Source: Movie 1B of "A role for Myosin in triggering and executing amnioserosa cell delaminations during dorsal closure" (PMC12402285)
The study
The authors film living Drosophila embryos during dorsal closure, when the amnioserosa, an extra-embryonic epithelium on the dorsal side, shrinks and is covered by epidermis. Some amnioserosa cells leave the sheet basally before closure ends (delamination). The authors ask how single cells are removed, and test Myosin activity, endocytosis and caspase activity.

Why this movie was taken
It belongs to the basic description of unperturbed tissue. It is a small region cropped from a whole-tissue movie of an AS-GAL4, ECad:GFP control embryo, to follow a few cells closely. The single marker is E-cadherin-GFP, which labels cell junctions and so outlines the apical side of each cell; it appears dark on a light background. One panel. Whole-tissue movies were generally maximum projections taken every 2 min, but the interval for this file is not stated, nor is its scale bar length.

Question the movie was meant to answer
How do the apical shapes, areas and contacts of cells in this patch change over time?

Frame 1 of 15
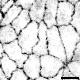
The amnioserosa is a single sheet of large, flat cells that spans the dorsal gap of the embryo. E-cadherin, the marker here, couples neighbouring cells at their apical junctions and links those junctions to actin and Myosin II. In dorsal closure generally, pulsed actomyosin contraction makes the apices fluctuate and then shrink overall, helping to draw the epidermis together, while about 10% of cells leave the sheet basally [PMC10775355]. The movie tests how individual apices in unperturbed tissue change area, shape and contacts, and whether any of them leave the sheet. The patch, about 44 µm across, lies near one corner (canthus) of the opening and is imaged every 2 min.

At this moment the patch is a continuous epithelium, but its cells differ in shape: some are broad polygons, others long wedges. The junctions also seem to differ in mechanical state. A long, straight contact between two wedge-shaped cells suggests tension, whereas kinked, wavy contacts elsewhere suggest slack membrane, though shape alone cannot prove either. E-cadherin is clustered into puncta along many contacts and concentrated at several vertices. Toward the lower right, several cells taper to a shared, E-cadherin-dense meeting point. In the whole-tissue movie from which this patch is cropped, a cell closed down at that spot about 10 min earlier, so this is a rosette left by a lost cell. The dense E-cadherin patch at the upper left edge belongs to narrow cells lining the rim of the opening. No cell can be called delaminating from one frame.

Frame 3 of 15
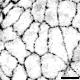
Neighbouring amnioserosa cells are changing apical area out of step, so the sheet deforms without visibly losing its integrity. The cell that contracts now is the broad, irregular one next to the narrow central cell: over these 4 min its apex falls from about 155 to 108 µm², by nearly a third. The central cell itself holds steady at about 110 µm², and the wedge-shaped cell on its other side, at about 150 µm², also barely changes, so neither simply absorbs the lost area. Lower in the patch, one rounded cell first widens as its neighbour narrows, then the two largely revert. This fits the pulsed apical behaviour known for this tissue, where medial Myosin pulses recur every 1.5–6 min [PMC4656187], though Myosin is not imaged here and frames 2 min apart catch such pulses only coarsely.

The contact between the irregular and central cells stays kinked, so it still carries more membrane than a straight border would need. No neighbour exchange is clear, and the E-cadherin-rich rosette persists. The irregular cell's contraction could be a fluctuation or part of the tissue's net shrinkage, and the central cell shows no commitment to delamination yet.

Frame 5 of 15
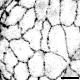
The central amnioserosa cell now begins to lose apical area, from about 113 to 92 and then 73 µm² in 4 min. It was steady before, so this could still be one strong contraction, but it has not rebounded. It narrows to a thin strip, from about 7.5 to 5 µm across, while keeping its length. The cells on both sides spread modestly into the space, the irregular one recovering from its earlier contraction and the wedge-shaped one broadening, its once straight far contact bowing slightly outward. The central cell's short contacts below shrink, chiefly that with the rounded cell toward the wedge, yet it still touches both lower cells, so no neighbour exchange or exit has occurred. Its side contact stays kinked but does not become wavier, and E-cadherin persists as strong puncta, suggesting junctions are compacting or being removed in step rather than dissolving. Internal actomyosin is the likely driver, but squeezing by neighbours would look similar.

The tilted cell higher up shortens with kinked edges, then partly recovers, which fits reversible fluctuation. At the rosette, E-cadherin now separates into two vertices with weak signal between them, so it may be resolving. At the upper left, one narrow cell of the rim now comes into view behind its dense E-cadherin border.

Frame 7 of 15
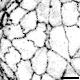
The central amnioserosa cell is now collapsing apically, from about 73 to 56 and then 24 µm² in 4 min. It narrows moderately at first, then more sharply, until its two side junctions nearly meet along mid-length and only small outlined pockets of apex remain near the ends. It also shortens slightly, so its apical area is falling in both directions. This strengthens the case for delamination over a pulse, but E-cadherin outlines still link it to the sheet and basal exit is not visible. Its junctions are beaded and ragged, as expected if perimeter shrinks faster than membrane and E-cadherin can be removed, probably by endocytosis, which this marker cannot test.

The irregular neighbour's edge follows the collapsing border and keeps the epithelium covered, but that cell becomes rounder rather than larger, and the wedge-shaped neighbour ends no larger either. The lost apex is therefore mostly a loss of sheet area, which would help the tissue contract. The irregular neighbour's contact above the collapsing cell's end becomes more E-cadherin-rich. Its contact with the broad cell below is shorter, wavy and has a signal gap at one end, perhaps slack or out-of-focus junction rather than a true opening. Kinked edges on cells farther toward the left suggest fluctuation there too.

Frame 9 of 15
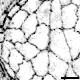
The central amnioserosa cell has nearly lost its apical surface. Its two side junctions come together along most of their length by the middle of the interval, then form one thick, fuzzy E-cadherin seam, with only a tiny meshed remnant at the end nearest the lower cells. The irregular and wedge-shaped neighbours now lie almost directly against each other, so the sheet stays sealed as the cell is removed. This strongly supports delamination, although the basal exit itself is not visible. The blurred seam probably combines the cell's compacted old junctions with new neighbour-to-neighbour adhesion, which this resolution cannot separate.

The irregular neighbour first narrows, then expands and rounds out against the seam. Its contact with the broad cell becomes continuous and straighter, so the earlier gap was not a lasting opening; tension has probably taken up the slack. Farther up, the tilted cell narrows and lengthens while its apical area stays near 90 µm², a change of shape without loss, unlike the central cell's sustained collapse.

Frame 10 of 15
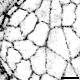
The central amnioserosa cell has now lost its resolvable apical surface. The meshed remnant near the lower cells is gone, and the fuzzy seam has sharpened into one E-cadherin line, strongest in its lower half. The irregular and wedge-shaped neighbours now appear to share a direct junction that ends at a compact vertex with the two lower cells, so removal closes without a visible hole. The dense lower part may still contain the lost cell's compacted junctions, and its basal exit remains inferred. Resolving that crowded vertex would require further junction remodelling.

Nearby contacts also change. The irregular neighbour's junction with the tilted cell goes from kinked and beaded to smoother, more continuous and E-cadherin-rich, while the contact below the cell to the left loses its waves. Local tension may be taking up slack, though this is only one interval. The tilted cell's contact with that left-hand cell stays faint and broken near its lower end, probably sparse or out-of-focus E-cadherin rather than a breach.

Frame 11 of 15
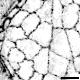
The sheet has absorbed the central cell's loss without reopening: its two former neighbours stay joined, and no apical remnant reappears, which strengthens the reading of delamination. Their junction is now slightly kinked in its lower part and somewhat less E-cadherin-rich, so the new contact still seems to be remodelling. At its base, the contacts with the two lower cells appear to meet it at slightly separate points. The crowded vertex may therefore be resolving into a short junction between the wedge-shaped cell and the lower cell opposite, but blurred E-cadherin leaves this tentative.

Elsewhere, junctions change their apparent slack. The tilted cell becomes rounder, and its contact with the irregular neighbour turns beaded again. Its faint contact with the left-hand cell is now continuous and kinked, arguing against a breach. Farther down, smooth contacts become beaded or wavy, probably as local tension falls. The small oval profile near the upper-left margin is one of the narrow cells lining the rim of the opening, outlined by a dense E-cadherin border.

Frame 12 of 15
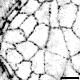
The cells still hold the sheet closed where one was lost: the junction between the two former neighbours has lost its lower kink and runs as one smooth E-cadherin line, as expected if slack membrane was removed or tension rose. It ends in a compact E-cadherin punctum, probably residual or newly clustered adhesion material. Signal between this punctum and the contacts below is weak, so a short resolving junction there remains unconfirmed; thin or out-of-focus adhesion is likelier than a hole.

The left-hand cell rounds toward the tilted cell, which narrows and loses apical area, from about 88 to 75 µm², while their kinked contact becomes a smooth arc. A discrete E-cadherin spot now sits just inside the left-hand cell, beside this arc. It could be E-cadherin internalised as excess junction was removed, since ruffled junctions in this tissue lose material in an endocytosis-dependent way [PMC6291457], but a leftover membrane fold would look similar. The narrow rim cell at the upper-left margin is squeezed to a sliver beside the dense tissue edge, without clearly disappearing.

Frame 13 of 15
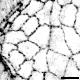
The replacement junction keeps remodelling: the line between the lost cell's two former neighbours stays straight but is beaded and blurry again, and its terminal punctum looks less compact. Just below it, the two lower cells' contact now meets the wedge-shaped cell at a clear, separate vertex. This could be the crowded vertex opening into a short junction between the wedge-shaped cell and the lower cell opposite, though E-cadherin there is weak and one frame cannot show that it is stable. Such neighbour changes are rare in this tissue except where cells leave it [PMC10775355].

The tilted cell's lower end withdraws while its apex stays small, and the E-cadherin-dense vertex beneath draws out into a longer, thinner contact between the left-hand cell and the irregular neighbour. Their pulling or the tilted cell's contraction could explain this. The spot inside the left-hand cell is gone, which fits a transient endosome or a flattened fold. Near the lower-left tissue edge, two small cells both lose a little apical area. This is modest and fits the general shrinkage of the tissue, not a second delamination.

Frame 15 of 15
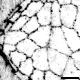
The replacement junction still seals the sheet, but it is losing E-cadherin: its middle third fades by roughly a quarter over these 4 min, leaving a fainter line between stronger ends, while the tilted cell's contact with the irregular neighbour keeps its signal. The excess material from the lost cell is probably being dispersed or removed, though tilt out of focus could contribute. The two lower cells' contact, which met the wedge-shaped cell separately, rejoins the end of this junction at one blurred meeting point, so the crowded vertex has not stably resolved. Shifting pulls from the four cells, probably with weak adhesion, could keep such a vertex opening and closing.

The tilted cell loses more apical area, to about 65 µm², and becomes more angular as the left-hand cell pushes a pointed end toward the irregular neighbour; their short E-cadherin-rich contact persists. Near the tissue edge, the contact between two small cells straightens, then folds sharply into a step, suggesting slack returned as they fluctuated.

Overall, most apices shrink modestly without being lost, whereas the central cell collapsed progressively and never reappeared. That supports delamination, with basal exit inferred and Myosin, endocytosis and caspase contributions untested.

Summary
The amnioserosa remains a sealed sheet by continually remodelling its E-cadherin junctions as individual apices change area out of step. Pulsed actomyosin probably drives these changes, but Myosin was not imaged. The patch is cropped from a whole-tissue movie whose clock advances 2 min per frame. In frames 1–3 the irregular neighbour contracted (about 155 to 108 µm²) while the central cell held near 110 µm². The central cell then fell to 73 µm² by frame 5 and 24 µm² by frame 7; its side junctions became ragged and met, and by frame 10 no apex was resolvable, so the collapse took 10–14 min. Its flanking neighbours then shared a single junction, which never reopened but lost E-cadherin through frame 15, while the crowded vertex below it briefly seemed to separate, then rejoined. The sustained, one-way loss fits delamination, as the authors' caption also states; basal exit itself was not visible. The two flanking and two lower neighbours together kept almost the same area (about 532 to 542 µm², frames 3–10), so the lost apex was mostly removed from the sheet rather than replaced. Meanwhile the E-cadherin-dense rim moved into the patch; the whole-tissue movie shows both epidermal margins converging, so this is ongoing closure rather than drift.

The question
The movie answers the question for one cell and its neighbours. The central cell is stable (frames 1–3), loses area progressively (frames 3–9) and disappears by frame 10. Other apices fluctuate on top of a slower net shrinkage: the tilted cell goes from about 90 µm² to 101 and then 65 µm² (frames 1, 3 and 15), and the broad cell falls from about 123 to 87 µm². Contacts change with the collapse: the central cell's side junctions converge, its contacts with the lower cells are lost, and its two flanking neighbours become joined (frames 8–15). Other contacts alternate between straight and kinked. Frames 2 min apart undersample pulses with periods of 1.5–6 min [PMC4656187], and blurred E-cadherin leaves vertex topology uncertain (frames 11–15). The apical marker cannot show basal exit, and one event cannot establish typical behaviour or cause.

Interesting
First, the central cell collapsed mainly across its width (about 7.5 to 3 µm in frames 3–7, while its length fell only from about 20 to 18 µm), leaving a new junction along its former long axis. This could mean that its side neighbours, or anisotropic internal contraction, set the closure direction. The shape change is clear; its cause is not. Imaging Myosin with E-cadherin, and cutting flanking or internal actomyosin by laser, would distinguish them.

Second, cell loss leaves two different scars in the same patch. The whole-tissue movie shows that the lower-right rosette formed where a more compact cell closed down about 10 min before frame 1, and it had only begun to split by frame 5. The central cell instead left a line. Perhaps the shape of the collapsing cell decides between rosette and junction. Confidence is high for the two outcomes, low for the reason. Comparing cell elongation before exit with the scar left, over many cells, would test this.

Third, the new junction starts E-cadherin-rich and then fades: between frames 10 and 15 its mean signal falls by about 30%, most in its middle third, while a nearby contact stays constant. Compacted material from the lost cell may be cleared, probably by endocytosis, which removes excess junction in this tissue [PMC6291457], or the line may simply tilt out of focus. Confidence is moderate for the fading, low for the cause. Following such junctions in the Rab5-inhibited amnioserosa, with full z-stacks, would test it.

